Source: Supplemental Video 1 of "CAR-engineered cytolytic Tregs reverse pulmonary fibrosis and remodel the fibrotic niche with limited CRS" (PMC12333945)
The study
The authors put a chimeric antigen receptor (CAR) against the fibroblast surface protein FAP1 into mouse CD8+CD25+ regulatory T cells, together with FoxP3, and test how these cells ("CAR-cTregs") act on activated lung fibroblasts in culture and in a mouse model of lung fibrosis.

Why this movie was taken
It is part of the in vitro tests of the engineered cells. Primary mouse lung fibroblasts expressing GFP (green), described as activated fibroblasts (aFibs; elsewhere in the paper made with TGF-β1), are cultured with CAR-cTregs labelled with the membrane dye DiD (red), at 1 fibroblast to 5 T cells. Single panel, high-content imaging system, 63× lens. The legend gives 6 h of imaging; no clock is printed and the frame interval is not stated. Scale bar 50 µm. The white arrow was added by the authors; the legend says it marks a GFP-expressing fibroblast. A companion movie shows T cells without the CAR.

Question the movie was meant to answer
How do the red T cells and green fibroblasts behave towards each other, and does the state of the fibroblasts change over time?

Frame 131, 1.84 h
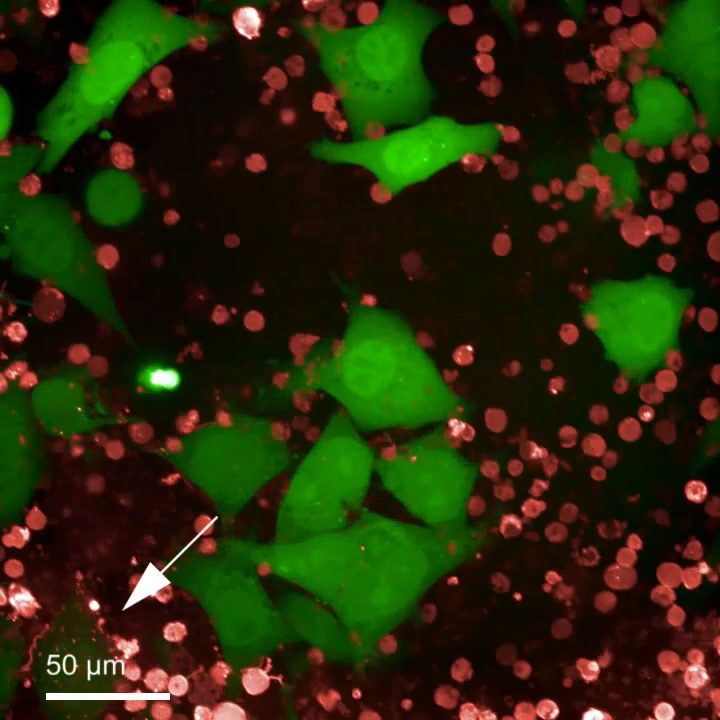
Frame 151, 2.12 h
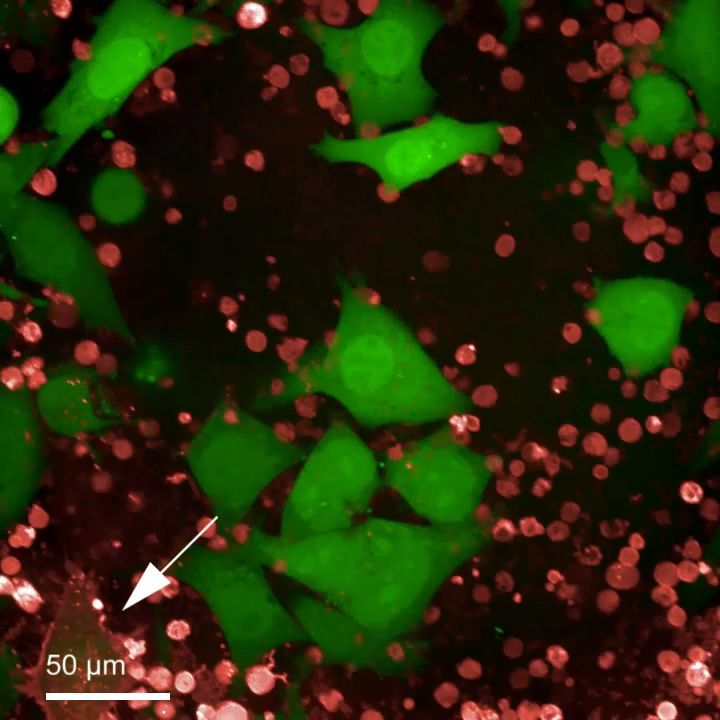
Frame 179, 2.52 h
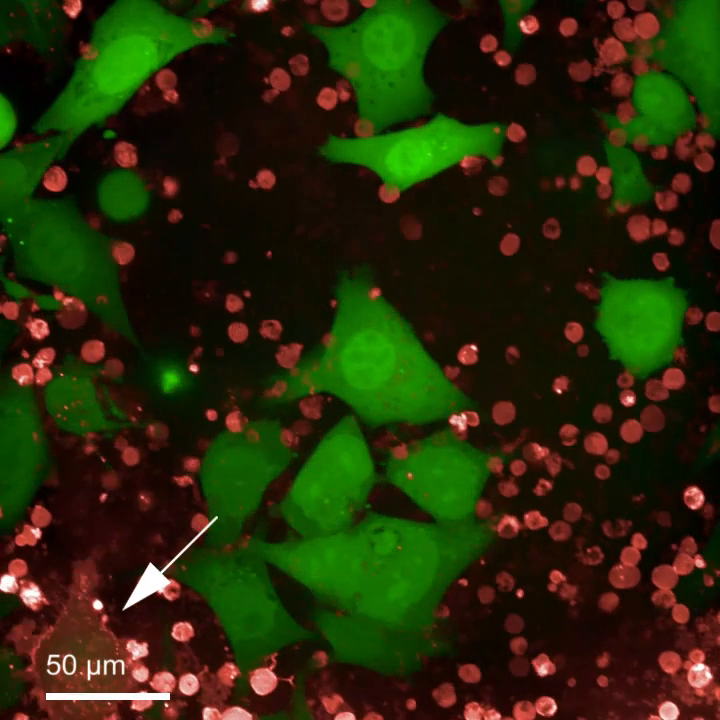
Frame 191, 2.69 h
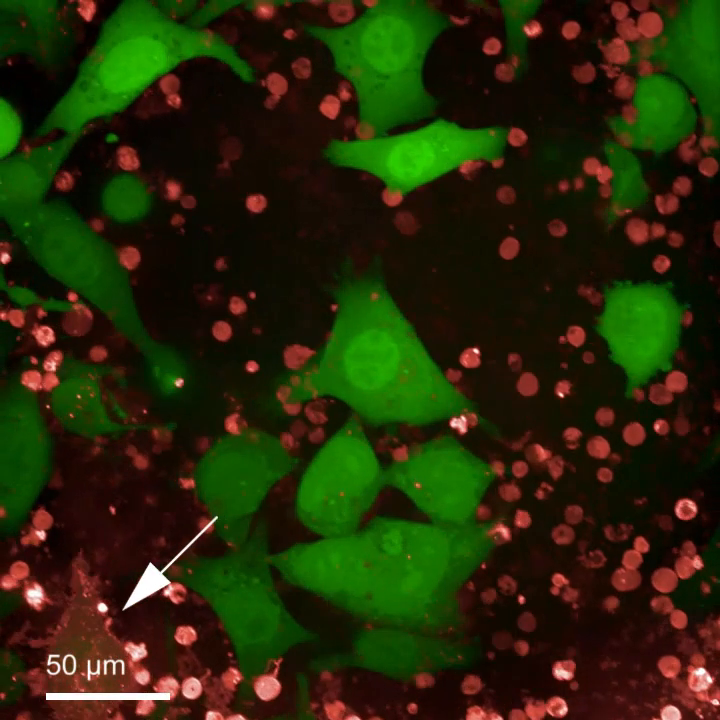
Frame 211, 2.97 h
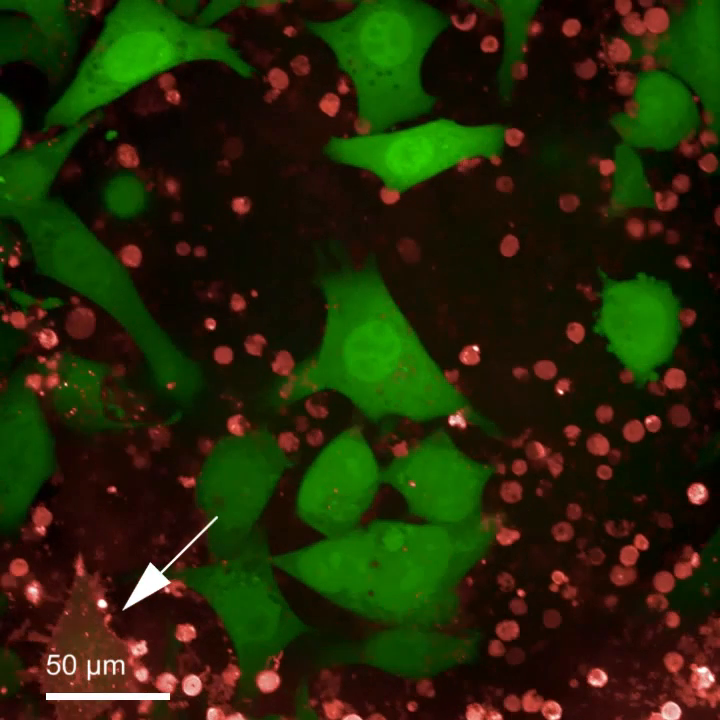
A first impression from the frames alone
Whole-cell DiD coating appears in about one imaging step, with partial GFP loss, well before any retraction. Frames: specks and strands only at 1.84 h. By 2.12 h DiD outlines the whole cell and its weak GFP is lower. The spread shape then holds until about 3.5 h, with clear retraction by 3.8 h. Known: DiD is lipophilic and stays in membrane unless membranes fuse, are transferred or are shed. Inference: fusion at the T-cell contact, coating by vesicles or debris, or dye entry through a leaky membrane. The delay of about 1.5 h does not fit immediate lysis. The authors already call this cell's fate contact-dependent apoptosis; the step-like dye gain followed by a lag is the part not explained.

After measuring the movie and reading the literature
Fibroblasts suddenly take on T-cell dye, CAR or not
In each of four films a green fibroblast becomes coated with the T cells' membrane dye and keeps moving its edges; this happens at the three cells the authors mark as dying, but also at one cell in the film of T cells without the targeting receptor, so the coating alone does not show targeted killing.

Two limits first. Cause and cell death cannot be tested here: there is no viability dye, second membrane marker or raw channel. And the test of CAR dependence came out against it.

The authors mark one fibroblast in each CAR movie and call its fate contact-dependent apoptosis. What those cells visibly do is take on the T cells' membrane dye. In movie 1, which holds 42 distinct images, the cell carries only specks until 2.0 h. Interior red then goes from about 40 to 71 to 92 in two intervals and stays level, while neighbour and background do not change. The dye fills the outline already seen in green. This is a real single-cell event.

The claimed GFP loss is not established. Displayed green does not fall; a loss appears only if the merge is assumed additive, which dye specks on other green cells do not support. The lag is supported for this cell: it stays spread with moving edge sheets for over an hour, then shrinks from about 12,000 to 8,000 pixels between 3.4 and 4.0 h.

A detector that finds the arrowed cell in 3 of 3 CAR movies also finds one cell in the no-CAR movie. That green cell, at the left edge, rises from 16 to 69 in two intervals, then stays coated and ruffled for the remaining three hours. I had first judged this movie negative by eye. So coating occurs in 4 of 4 movies, one clear cell each; the abrupt rise in 2 of 4 cells; clear retraction in 2 of 4. Movies 2 and 3 load over about an hour. With one clear cell per film, frequencies with and without CAR cannot be compared.

Edge movement after coating in all four cells argues against immediate lysis. I favour bulk passage of T-cell membrane or dye to living fibroblasts (about 50%), over uptake of shed dye by already damaged cells (about 30%). Fusion is less likely.

This does not question the authors' bulk killing data: LDH release, antibody blocking and fibroblast counts show CAR-dependent loss. It says that redness in the movies is not by itself evidence of it. Those figures and Figure S5 do not show the dye gain.

The nearest paper I opened films CAR-T membrane passing to living tumour cells, and DiI transfer between cells is a known caution. What is left as new is fibroblast targets, speed in two cells, and a case without CAR.

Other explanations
1. Damaged or dying cell whose altered membrane takes up shed dye or debris (about 30%). For: later contraction in S1 and S3; CAR-cTregs kill in bulk assays; T cells without CAR can also meet a cell dying for other reasons, so the S4 case does not exclude it; scrambling alters uptake of some hydrophobic probes with the barrier kept (DiD not tested in passages read). Against: ruffling for an hour or more in 4 of 4 cells, S2 and S4 not retracting, no fall in displayed green.
2. Complete T cell-fibroblast fusion (about 10%). For: two-interval rise in S1 and S4. Against: bright T cells on the S1 margin persist; S3 loads slowly. Partners outside the frame not excluded.
3. Separate DiD-positive adherent cell overlapping the fibroblast (about 7%). Against in S1: fills the existing GFP outline. Weaker against in S2, S3 and S4.
4. Focus, gain, splice or display step (about 3%): neighbours and background unchanged.
First reader's leaky membrane with GFP loss: weakened, since the GFP loss is not established. Its lytic CAR-specific version is further weakened by S4.

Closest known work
Nearest: PMC10749292 (opened in passages): dye-labelled CAR-T membrane and CAR molecules pass to surviving tumour targets, filmed every 3-5 min. Same: T-cell membrane onto live targets. Left as new: fibroblast targets, cell-wide coating in about two intervals in 2 of 4 cells, ruffling afterwards, and one case without CAR.
PMC10353338 (opened): DiI passes from labelled to unlabelled cells and stays in dead ones; already warns against reading such dye as cell identity or viability. No T-cell attack.
PMC13696883 (opened): scramblases change hydrophobic probe uptake without general leak; no DiD in passages read.
PMC3552572 (opened): fibroblast to CD14+ monocyte dye transfer, opposite direction.
PMC11967428 (abstract only): breast cancer cells gain T-cell CD45 by contact.

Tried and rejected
CAR dependence: my first reading, that coating was absent from S4, was wrong; a better detector and close view found one. Detectors: a check picked up T-cell clusters; a check found S1 and S3, missed the S2 arrow cell and gave one unexamined 550 px hit in S4; a check finds all three arrowed cells. Hits in S1 are two parts of one cell; in S2 they cover more than one overlapping cell near the arrow. Its thresholds require GFP, so GFP-negative coated cells are missed; rates cannot be compared from one clear cell per film.
GFP loss from G-B: withdrawn (a check gave no output). Focus or contrast step: rejected. Fixed-region traces in S2 and S3 are confounded by movement. T-cell loss could not be counted (saturation, frame edge). Literature searches in checks: those in 22, 23, 29 and 35 gave nothing closer; 27, 28 and 36 gave papers opened above, except PMC3552572 from 29.

